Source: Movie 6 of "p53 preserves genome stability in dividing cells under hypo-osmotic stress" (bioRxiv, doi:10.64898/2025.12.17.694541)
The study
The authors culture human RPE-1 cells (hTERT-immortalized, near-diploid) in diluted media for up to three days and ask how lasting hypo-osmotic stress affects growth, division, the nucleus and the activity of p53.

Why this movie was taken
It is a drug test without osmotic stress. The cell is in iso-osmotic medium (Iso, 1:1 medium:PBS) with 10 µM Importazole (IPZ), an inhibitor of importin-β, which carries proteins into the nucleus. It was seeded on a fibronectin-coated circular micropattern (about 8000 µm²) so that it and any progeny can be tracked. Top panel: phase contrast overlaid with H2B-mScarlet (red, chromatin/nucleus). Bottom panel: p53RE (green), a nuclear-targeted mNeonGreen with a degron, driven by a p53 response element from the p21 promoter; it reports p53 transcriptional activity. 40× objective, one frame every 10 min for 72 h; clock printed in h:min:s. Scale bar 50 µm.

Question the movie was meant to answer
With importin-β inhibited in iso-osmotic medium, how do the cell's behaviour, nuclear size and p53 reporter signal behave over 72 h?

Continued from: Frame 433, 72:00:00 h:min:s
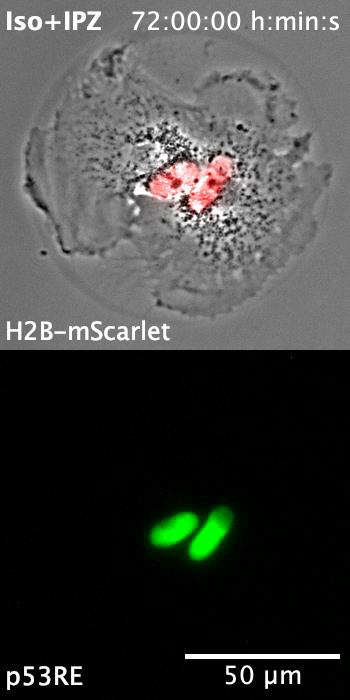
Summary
Importin-β carries cargo through nuclear pores, RanGTP releases it inside, and active p53 drives p21 and this reporter. One RPE-1 cell patrolled its island in interphase with near-basal p53RE until about 22:00, then a modest rise. It entered mitosis at about 32:00, reached anaphase at 32:30 and had two apparently normal daughters by 32:40. Reporter was back in both nuclei by 32:50. From about 35:00 both daughters raised p53RE far beyond H2B-mScarlet, unequally, until the first approached display saturation at about 47:30. Several later jumps (45:00, 47:10, 57:10) were shared by H2B-mScarlet and mainly reflect nuclear shape or focus, but output stayed high. Because the degron removes old reporter, this implies continuing p53-driven transcription, and its nuclear filling shows import persisted. Neither sister divided by 72:00, about 39 h after birth. Migration never failed: the sisters first parted after contact, stayed joined from about 52:50, reversed together between rims, then rotated around each other from about 68:00.

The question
Partly answered. Under Importazole, the cell stayed motile, divided once, and its daughters did not divide again. The mother's nucleus did not shrink and projected about 165 µm² before mitosis. Daughter nuclei regrew unequally: one approached that area as a thin rod by 41:00, the other stayed near 105–115 µm² until 50:00 and reached about 145 µm² only by 62:00. In the study's untreated Iso movie, daughter nuclei went from about 100 to 180 µm² within some ten hours (mother about 205 µm²) and divided again 15–17 h after birth with p53RE still faint. The Hypo movie's daughters, like these, stayed undivided with p53RE on and nuclei below the mother's size. This fits impaired post-mitotic nuclear growth, and nuclear transport is known to help set nuclear volume through colloid osmotic pressure [PMC12356907]. Projected area is not volume, however, and each condition is one lineage without a direct import measurement. The movie cannot exclude off-target drug effects or prove permanent arrest, and saturation hides late increases.

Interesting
1. Both daughters activate p53 within hours of birth, after a mitosis too brisk to trip the prolonged-mitosis pathway. They may inherit stress signals from their slow-cycling mother, as RPE-1 daughters inherit p21 under glucose limitation [PMC10359942], or respond to incomplete nuclear growth. But the brighter daughter has the larger projected nucleus for many hours, so small size alone does not predict the signal. Moderately sure of the pattern, unsure of the cause. Test by tracking p21, 53BP1 and true nuclear volume across divisions, and washing the drug out before or after division.

2. The pair changes from separating after contact to coupled reversals, then counter-directed rotation. Junctions may couple front-rear polarity on a confined island. Confident of the behaviour; a p53 or drug role is speculative. Test with cadherin or Rac perturbation, and with p53-null and untreated pairs.

3. Dark perinuclear granules increase from the first hours, well before p53RE rises, and are abundant by 45:00. Untreated Iso cells also gain some, but far fewer per cell, and the Hypo cells have few. They could be lysosomes or lipid droplets, reflecting drug stress, altered nuclear import of regulators such as TFEB, or early senescence. Confident they accumulate, unsure what they are. Test with LysoTracker, lipid dyes, TFEB localization and β-galactosidase staining, against vehicle and p53-null controls.

